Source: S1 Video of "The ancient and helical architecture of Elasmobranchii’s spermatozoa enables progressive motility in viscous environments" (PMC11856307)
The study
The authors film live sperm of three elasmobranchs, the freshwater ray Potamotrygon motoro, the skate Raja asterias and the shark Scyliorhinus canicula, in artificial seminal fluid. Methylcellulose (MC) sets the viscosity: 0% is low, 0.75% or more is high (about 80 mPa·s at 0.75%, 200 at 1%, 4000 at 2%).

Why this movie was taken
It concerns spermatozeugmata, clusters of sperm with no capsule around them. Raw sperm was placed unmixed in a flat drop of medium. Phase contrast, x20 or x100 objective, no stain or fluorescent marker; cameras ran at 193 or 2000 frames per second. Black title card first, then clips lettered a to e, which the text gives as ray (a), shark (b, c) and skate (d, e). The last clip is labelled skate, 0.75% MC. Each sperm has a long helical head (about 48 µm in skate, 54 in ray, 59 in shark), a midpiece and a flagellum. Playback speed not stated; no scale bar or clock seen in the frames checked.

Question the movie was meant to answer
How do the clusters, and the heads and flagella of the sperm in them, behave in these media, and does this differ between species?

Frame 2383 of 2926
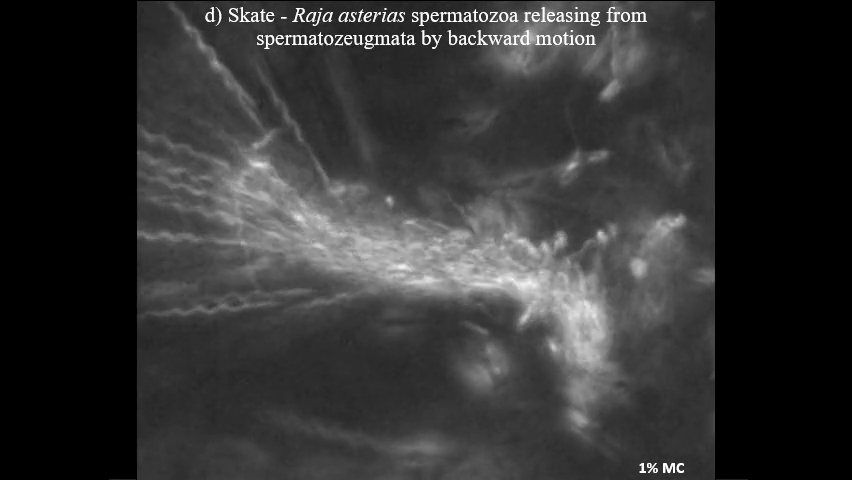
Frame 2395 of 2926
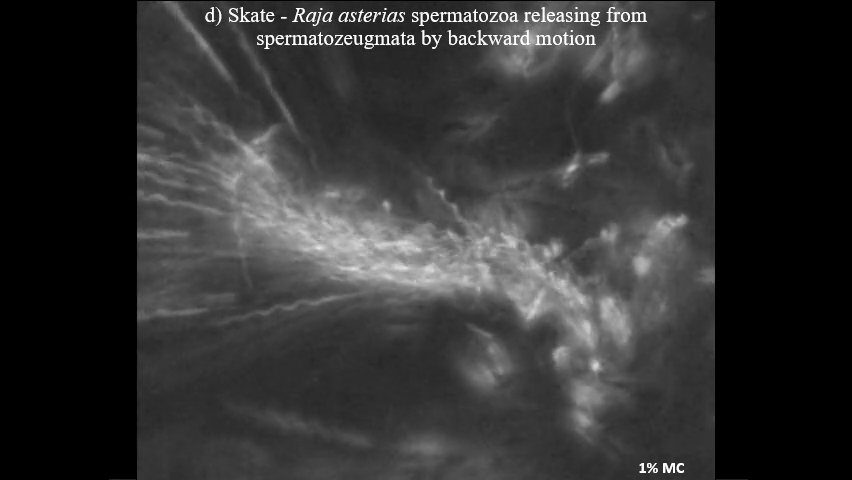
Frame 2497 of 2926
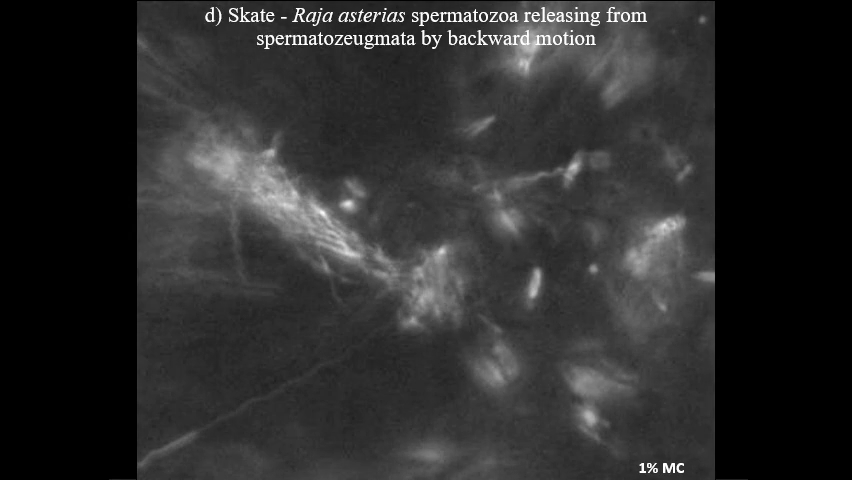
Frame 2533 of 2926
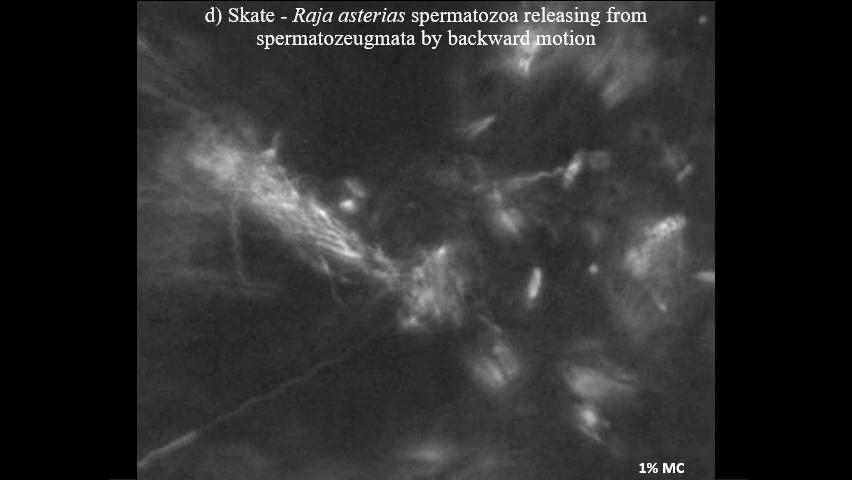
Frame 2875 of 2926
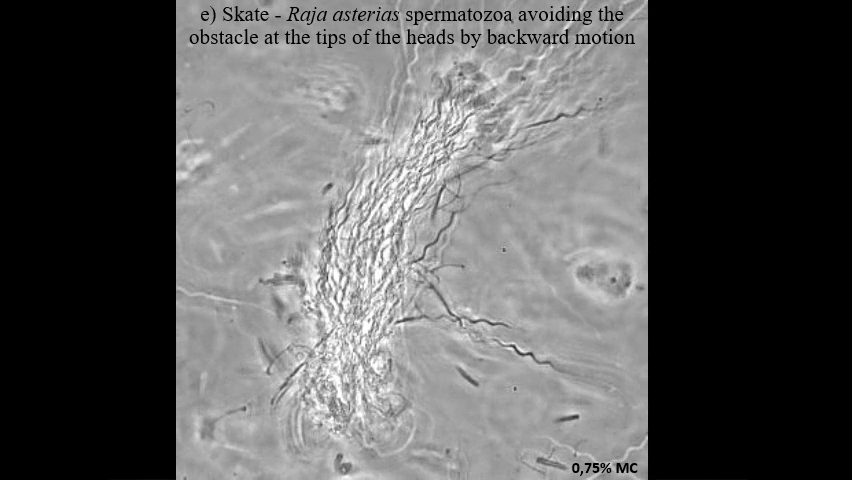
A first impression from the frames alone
The 'obstacle' may be the structure that holds the spermatozeugma together, so backing out would be unplugging from an anchor. Seen: head tips are inserted side by side in one cap that fits the width of the column (2628). They come out together, leaving a clear gap (2710), and only afterwards do heads pass beside the cap and fan out (2792-2875). A chance piece of debris would hardly match the column width and receive nearly all the tips. Known: in elasmobranch testes the heads of maturing sperm are embedded in Sertoli cells as tight bundles. Inference: the cap may be Sertoli-derived material or a secreted matrix that keeps the heads in register, and withdrawal would be the release step itself. The cap's identity is not shown.

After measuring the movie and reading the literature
Skate sperm bundle backs out of a cap
In one filmed skate sperm cluster the tips of the sperm heads start side by side in a soft granular cap, slide back out of it and then swim on past it; the authors call the cap an obstacle, and whether it is a part of the cluster or gathered debris cannot be told from the film.

What the cap is made of, whether skate clusters usually carry one and whether it bears load are all untested, and these files cannot test them. What follows rests on one cluster and one event.

Skate sperm leave the male in clusters of parallel helical heads. In the last clip one such cluster has a granular cap over its head tips. The authors call it an obstacle that the sperm avoid by swimming backward. Could it be part of the cluster?

The movement is real. At the start, striations continuous with the heads run into the cap. In the frame of the tracked cap, the front of the heads lies about 4-8 px below cap centre at 2626-2641, 20 px at 2671 and 32 px at 2716-2761, then returns to 20-24 px by 2776-2791. Before 2671 part of this is the cap bunching and drifting forward, partly with local flow. Between 2671 and 2761 the cap moves slightly toward the heads while the gap still widens, so the heads retreat. Two other measures did not show this cleanly: an automatic tip line was jumpy, and texture correlation mostly ran toward the cap, probably because helices rotate. An edge head lies beside the cap before the gap opens, faint strands bridge the gap, and the cap is finally carried forward and overrun. Frames after 2876 are a freeze.

The paper does not identify the cap. Fig 3B is this same cluster, with the end zone unlabelled. The text says skate clusters have no surrounding matrix and are held by coiled heads.

Precedent exists for an anchor. In ray testis, helical heads are inserted into Sertoli cytoplasm through membrane openings; shark bundle heads connect to Sertoli cells; duct secretion supplies a matrix for spermatozeugmata; ant sperm bundles have their tips in an extracellular cap. I infer material of the bundle's head end (45%) just ahead of gathered debris (40%). The width match does not separate them: heads pushing forward would shape soft debris to the column.

That the cap holds the cluster together is poorly supported (15%). The column stayed parallel for about 75 frames after the tips left, although its measured width crept from 71 to 88 px. A broad cap is seen in 1 of 2 skate clusters; the other, in clip d, has only a small knob joined by a few curved heads. The other three movies show no skate cluster.

What remains new is modest: the tips start inside the 'obstacle', so it may belong to the cluster. Counting caps on fresh clusters and electron microscopy of the contact would decide.

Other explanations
(a) Trapped debris or mucus, the authors' 'obstacle', about 40%. For: soft and granular, with a separate lump; another granular body lies in the field; clip d has no broad cap; forward-pushing heads would gather soft debris to the column's width, so the width match does not discriminate. Against: tips already in it in register in the earliest image.
(b) Shed sperm material (acrosome contents, residual cytoplasm, sleeves), about 12%. For: the paper says sleeves collect at cluster exits. Against: cap is granular, not rod-like, and sleeves sit at the midpiece end.
(c) Optical artefact, below 3%: the cap was tracked at correlation 0.73-0.98 while the heads moved relative to it.
(d) Gap made only by the cap drifting off: not excluded before 2671, when the cap moved about 15 px forward. From 2671 to 2761 the cap moved about 4 px back while the gap widened about 12 px, so the heads did retreat.

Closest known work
Nearest: PMC11856307 (opened), the source: same event, described as obstacle avoidance; left as new is only that the tips start inside the cap and that it may belong to the cluster.
PMC12856132 (opened): P. motoro testis, heads inserted in Sertoli cytoplasm through openings; same geometry, but testis, another species, dispersal before release.
PMC11173109 (opened): Mustelus mustelus, bundled heads connected to Sertoli cells; no live release.
PMC8468634 (opened): southern stingray ejaculate with aligned bundles, possible matrix remnants on heads; no cap, no backing out.
PMC8300314 (opened): Leydig gland secretes the matrix where spermatozeugmata form.
PMC3966874 (opened): ant sperm bundles with anterior ends in an extracellular cap; closest kind of structure, in an insect.
PMC3316625 (opened): beetle sperm conjugates, cell-cell or cell-matrix contact, dissociation mechanism unknown.
PMC8532847 (opened): catshark semen; no match for the terms.
Search results only, not opened: PMC2683793, PMC11594339, PMC3098850.

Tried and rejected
Cross-correlation of thread texture for sliding speed: correlation 0.15-0.6, mostly a toward-cap shift even while the tips retreated, probably helix rotation or aliasing; it does not support backward sliding and was not used. Automatic tip line from the texture gradient: jumpy, shows no clean retreat; replaced by profiles in the cap's frame. Free-particle track after 2806: lost. Counting heads through or beside the cap: heads overlap. Second capped skate cluster: none found in S2-S4; clip d shows a knob only.

